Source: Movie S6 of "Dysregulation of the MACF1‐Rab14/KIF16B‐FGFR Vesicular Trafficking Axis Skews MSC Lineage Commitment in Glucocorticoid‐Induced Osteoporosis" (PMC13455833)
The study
The authors treat mice and cultured mesenchymal stem cells with the glucocorticoid dexamethasone (Dex), and study bone and fat differentiation, the cytoskeletal linker protein MACF1, and the transport of FGF receptors inside the cell.

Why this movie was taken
It is one of two live recordings (Movies S5 and S6) of vesicles labelled for the small GTPase Rab14 and the motor protein KIF16B, in cells without and with Dex. The printed label "Dex" marks this as the treated one. Mouse C3H10T1/2 cells were co-transfected with mCherry-Rab14 (red) and EGFP-KIF16B (green); overlap appears yellow. Cells were filmed after 20 ng/mL FGF2 was added. The Dex dose for this movie is not stated. The figure legend gives spinning-disc confocal imaging at one frame per 10 s; the methods name a laser scanning confocal. No clock is printed. Single merged panel; scale bar 50 µm. White, yellow and blue arrows are drawn on; their meaning is not explained for this movie.

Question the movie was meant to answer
Where are the Rab14- and KIF16B-labelled vesicles in a Dex-treated cell, and how, if at all, do they move over time?

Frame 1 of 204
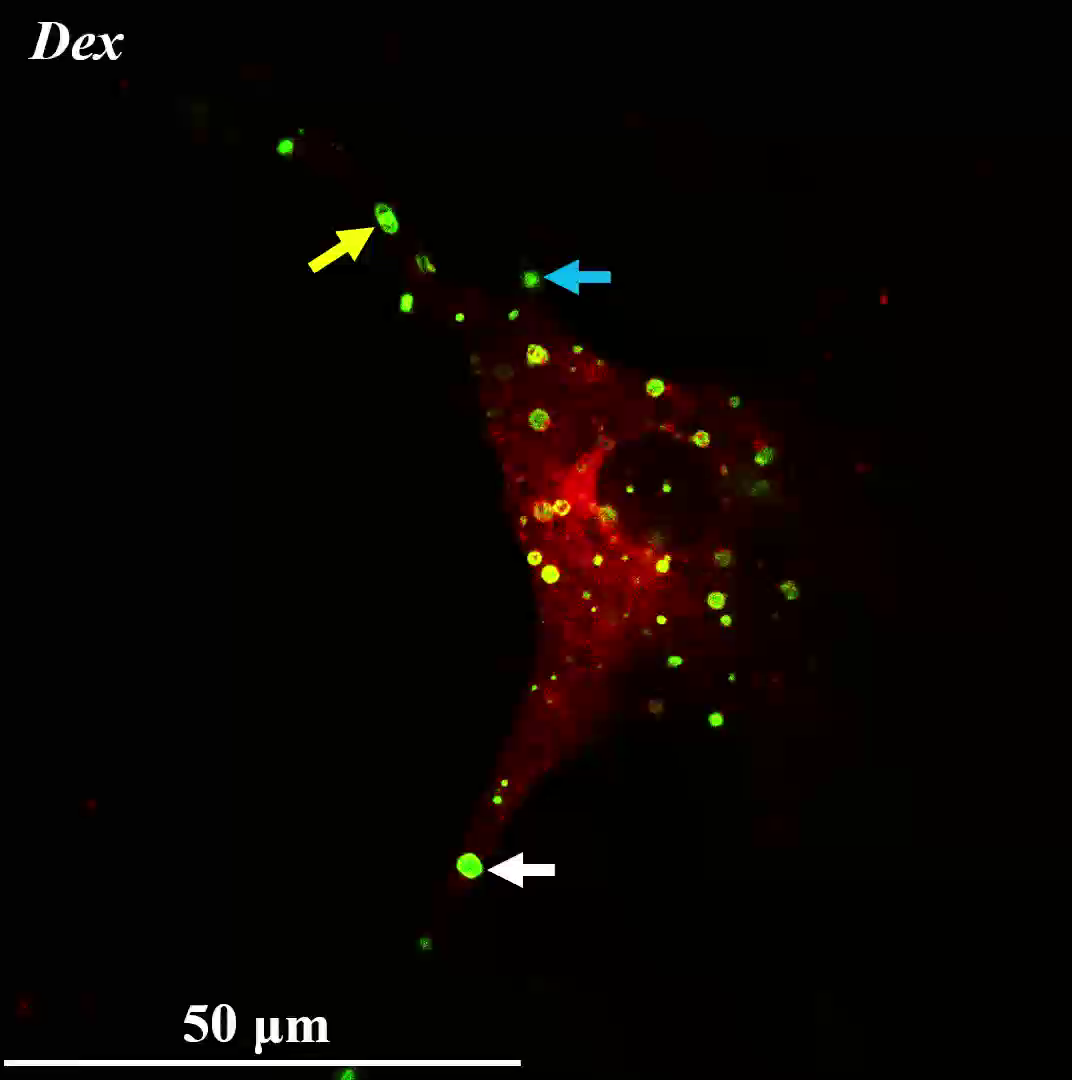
This C3H10T1/2 mesenchymal cell carries endosomal membranes labelled with mCherry-Rab14 and EGFP-KIF16B. From other work, KIF16B is a kinesin-3 motor that binds PI3P on early endosomes and walks toward microtubule plus ends, usually at the periphery. Active Rab14 can recruit it to carriers that deliver FGF receptors to the surface. MACF1 links microtubules to actin and could influence the tracks. The experiment asks whether this traffic runs in a Dex-treated cell given FGF2.

The cell is spread, with two tapering processes and a nucleus that excludes most Rab14. Rab14 is concentrated beside the nucleus, probably on Golgi and recycling membranes, and also forms a diffuse cytoplasmic pool. KIF16B sits on discrete bodies from under 1 to about 2.5 µm across, several with bright rims, as expected for a motor on the membrane of swollen endosomes. Bodies near the nucleus often carry both proteins, whereas those in the processes, including the arrowed ones, look dominated by KIF16B. The carriers are therefore not confined to the cell centre. Their large size may partly reflect overexpression, and without the untreated cell it cannot be assigned to Dex. One frame cannot show whether the peripheral bodies arrived recently, are moving or are parked.

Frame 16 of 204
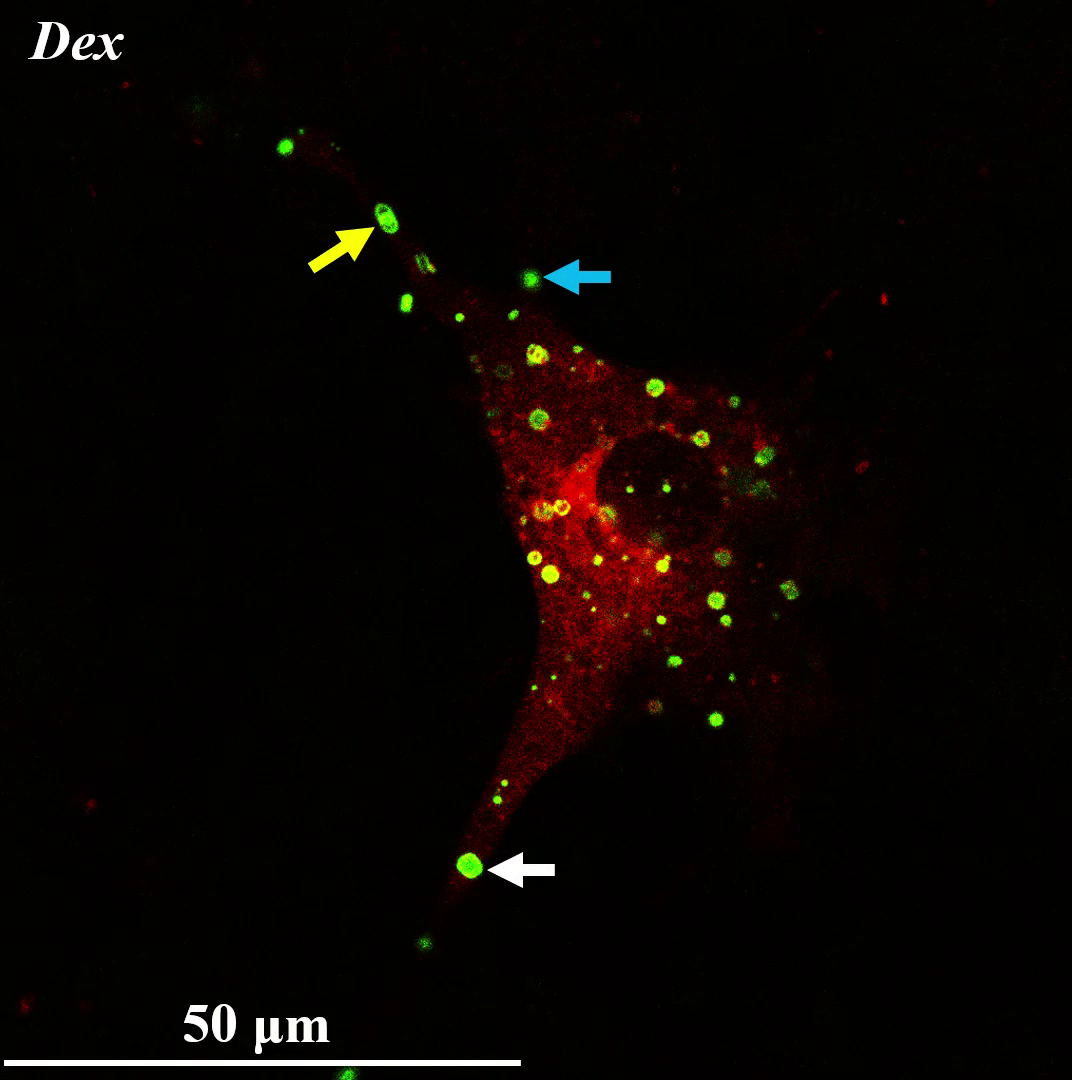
The labelled endosomes show no detectable transport over this interval. Every KIF16B-positive body, from the large ones in the processes to the sub-micrometre ones beside the nucleus, keeps its place, and no body visibly fuses, divides, or gains or loses Rab14. The Rab14 pool beside the nucleus also stays put, and the crisper nuclear outline and cytoplasmic texture come from video compression rather than Rab14 redistribution.

This is not yet evidence that Dex has stalled the traffic. If each movie frame were a separate 10 s exposure, about 150 s would have passed, and in living cells even tethered small endosomes usually jitter over that time, while kinesin-3 cargo can travel many micrometres. Such complete stillness, down to the smallest bodies, suggests that one recorded image is probably being held on screen, perhaps to introduce the arrowed bodies. Whether these carriers are parked or mobile therefore remains open.

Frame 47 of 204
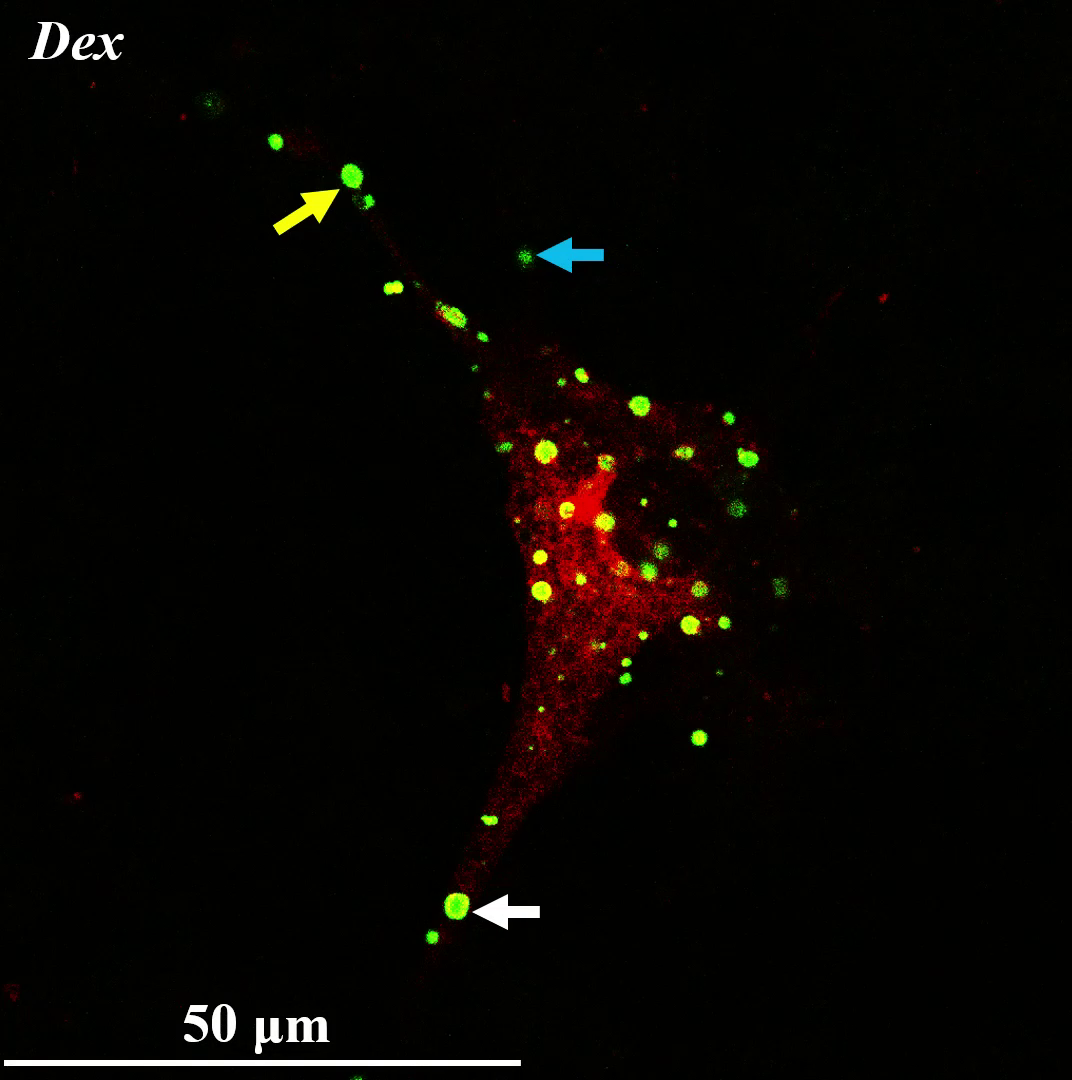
KIF16B-bearing endosomes do occupy different places in this Dex-treated cell, so the carriers are mobile, but their direction of travel is not secure. Taking the arrows to follow the same bodies, the one in the thin process lies about 5 µm farther out than in the opening image and the large one in the opposite process about 4 µm. Both lie closer to the bodies nearer the tips, and background specks differ by only about 1.6 µm or less, so drift alone cannot explain it. If the two images follow each other in time, plus-end transport by KIF16B or another kinesin would fit.

That order is not shown, however. The opening image was held unchanged and then replaced in one cut, and around the nucleus many of the smaller bodies can no longer be matched, more change than one short interval would be expected to give. If the opening image was recorded later, the same displacement is inward.

Several rimmed bodies now look filled, the third arrowed body dims and the Rab14-filled cytoplasm looks narrower, probably partly from a focus change, so neither Rab14 recruitment nor contraction is secure. The frame count gives no reliable speed.

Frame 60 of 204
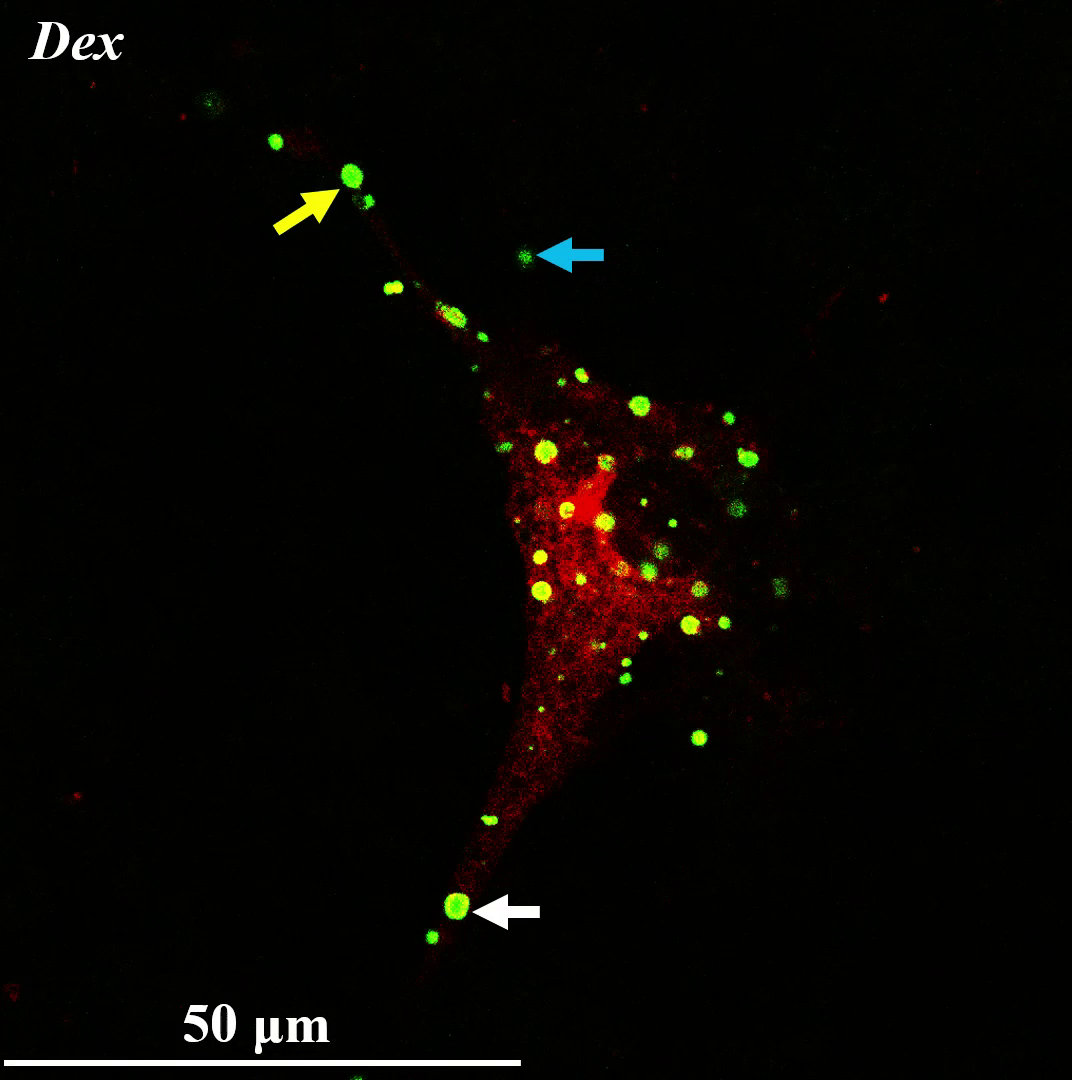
The cell shows no new transport over this interval: each KIF16B-bearing endosome, in the processes and beside the nucleus, keeps its place and its degree of Rab14 overlap, and the perinuclear Rab14 pool is unchanged. This is not evidence that the carriers moved outward and then parked. Even the speckle inside the dim bodies repeats, whereas a fresh scan of living endosomes would redraw that noise, so this is almost certainly one recorded image held on screen.

Holding is therefore not limited to the opening image; the movie probably steps through separate time points. The 4–5 µm differences in the processes remain the only measured displacement. They are net differences between two stills whose order in time is not shown, so they cannot establish a direction, nor distinguish steady motor-driven runs from brief runs with pauses or slow drift with the cytoplasm.

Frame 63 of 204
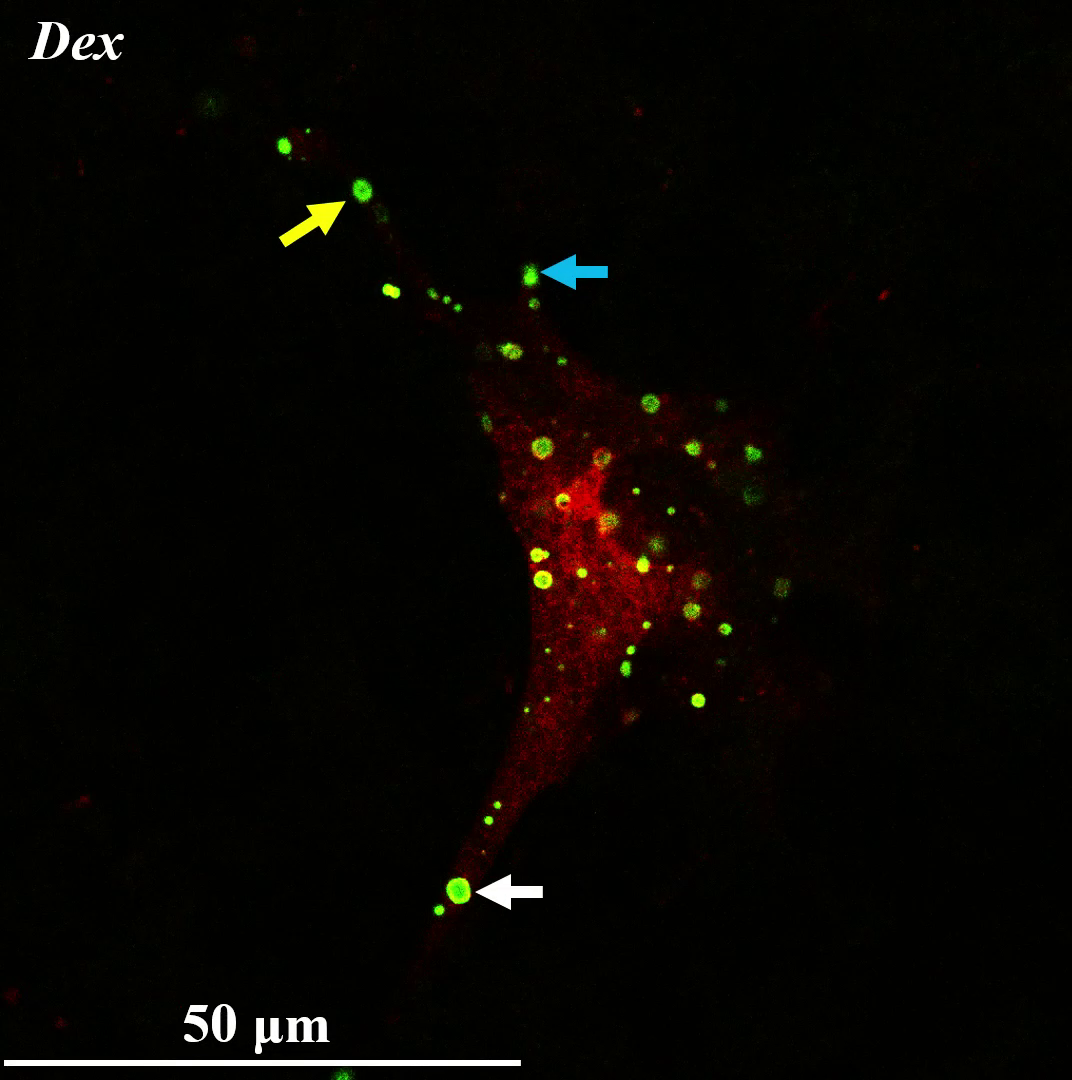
The cell draws its arrowed KIF16B-bearing endosomes toward the cell body, by about 1.5–2 µm in both processes and at the third site. The body nearest the tip beyond the large white-arrowed one retreats farther, about 3 µm, and one at the margin opposite the thin process moves over 3 µm toward the nucleus. A paired body beside the thin process and the background specks move less than 1 µm, so stage drift is not the cause. This is the first step whose direction can be read between two successive recorded images, and it is inward.

Inward movement could reflect dynein pulling against kinesin, as on early endosomes in other cells, or process retraction. Unequal shifts argue against uniform retraction alone, but motors cannot be identified here.

Rab14-containing cytoplasm now reaches toward the third body, suggesting a protrusion beneath it, extended or newly in focus. Rims reappear on several filled bodies, supporting the view that their extra overlap was optical rather than Rab14 recruitment.

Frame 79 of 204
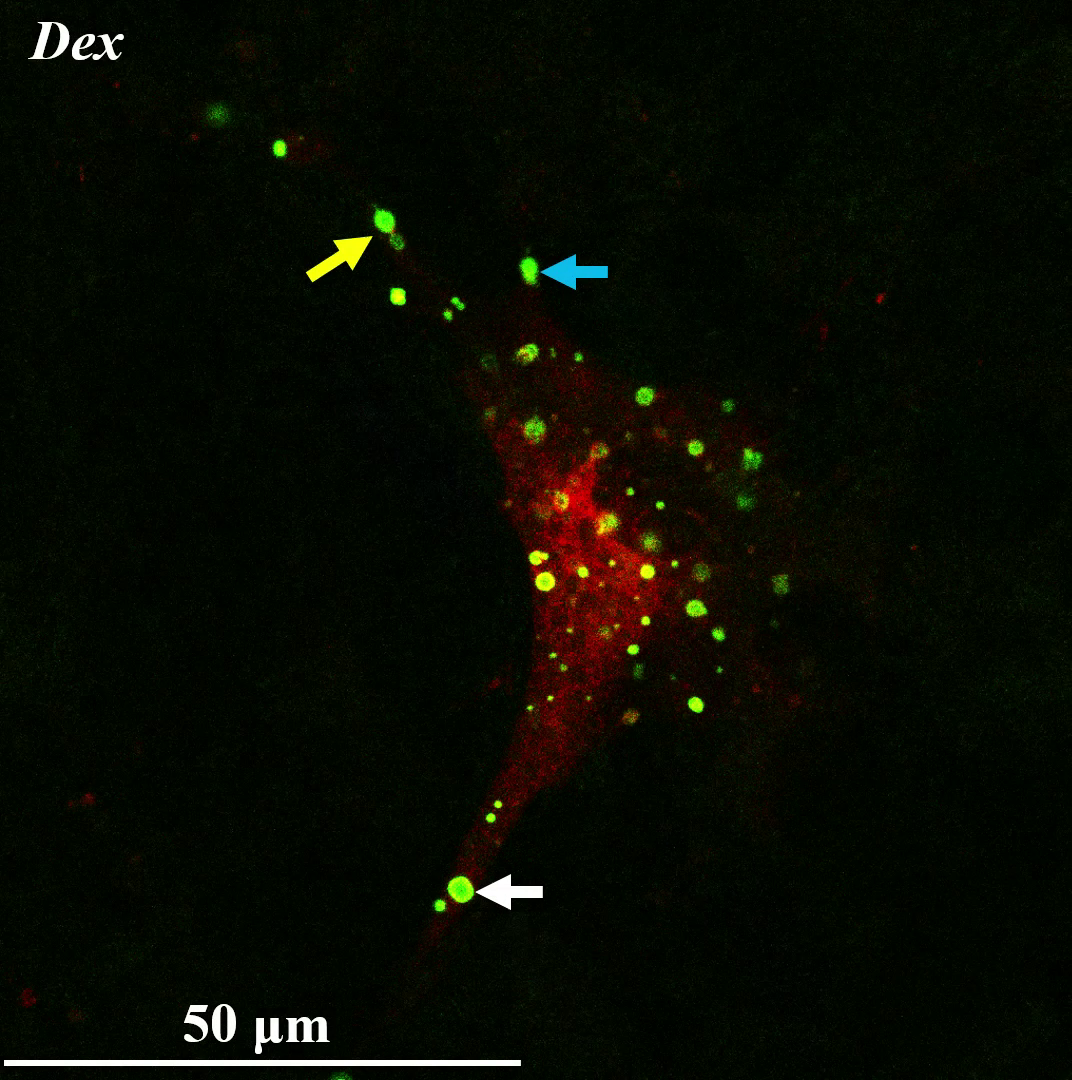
The KIF16B-bearing endosomes now behave independently. In the thin process, the yellow-arrowed body moves a further 3.5–4 µm toward the cell body, and its dim neighbour moves about 3 µm the same way. The body nearer that tip shifts less than 1 µm, as do the arrowed bodies at the other two sites. This weakens whole-process retraction and favours local transport: probably dynein, or a shared stretch of membrane, carrying two neighbours inward. The leading body has lengthened along the process with a short outward tail, consistent with pulling or tethering.

Near the nucleus most bodies shift under 1 µm, though a few reach 1.5–2 µm. The small body below the blue-arrowed one is no longer separate; it may have fused, moved or left focus. The brighter background makes apparent KIF16B gains unreliable. The image was held, then changed in one step, so speed remains unknown.

The layout of endosomes resembles the opening image more than frame 47 did, which adds to the doubt about when that image was recorded. Dex has not abolished movement, but sustained outward delivery is not evident.

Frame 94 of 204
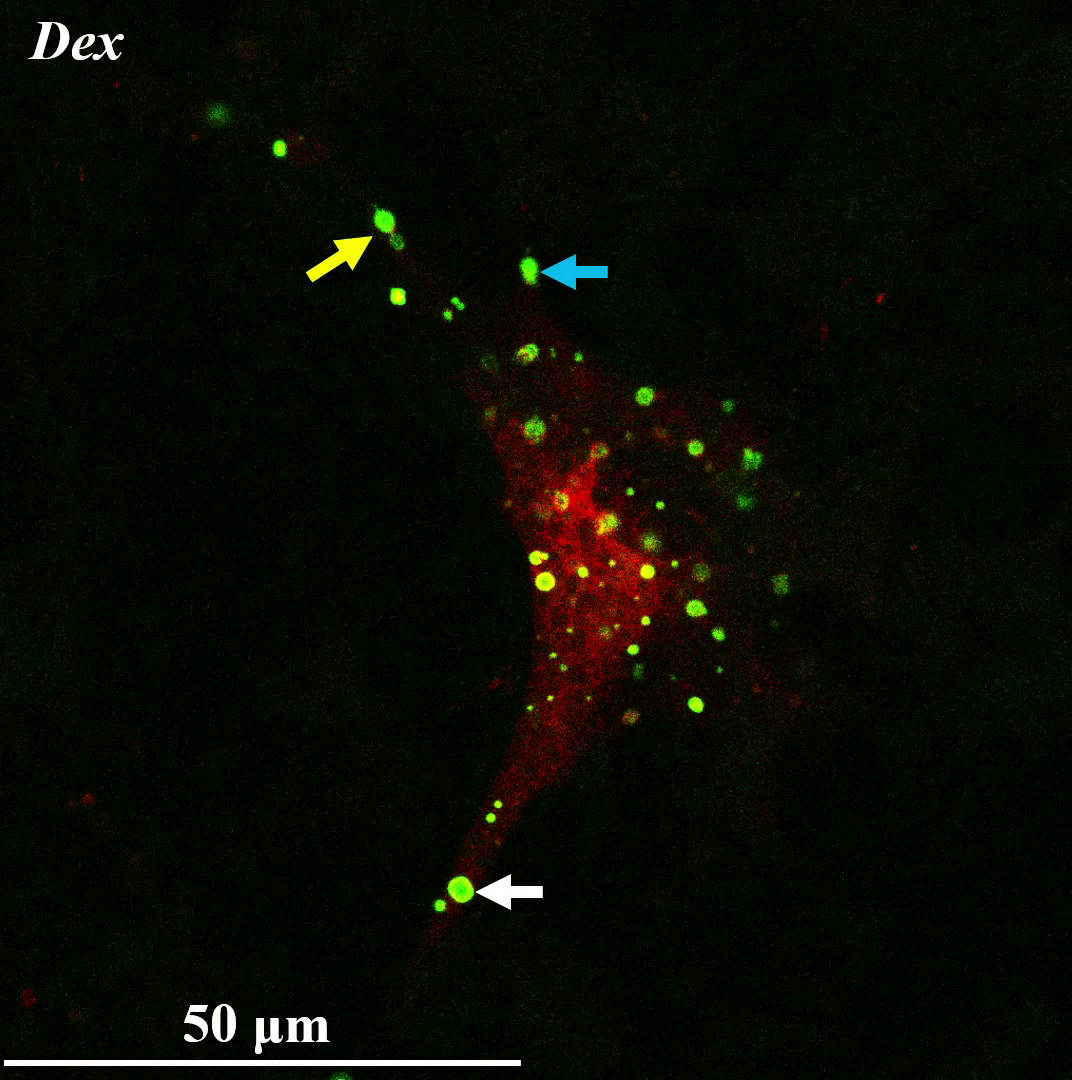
The cell shows no new transport over this interval. Every KIF16B-bearing endosome, in both processes and around the nucleus, keeps its position, shape and Rab14 overlap, and the perinuclear Rab14 pool is unchanged. As in the earlier still stretches, even the smallest bodies show no jitter, so this is most likely the same recorded image held on screen rather than a pause in traffic.

The stillness therefore says nothing about whether Dex has parked these carriers. It also leaves the last step untested. The yellow-arrowed body keeps exactly the same outward tail and the same dim neighbour, so one image cannot show whether the tail is membrane being pulled, a tether or a smaller vesicle lying against it. Leaving aside the opening image, whose place in time is uncertain, the record since frame 47 amounts to uneven inward movement, with no delivery toward the tips established.

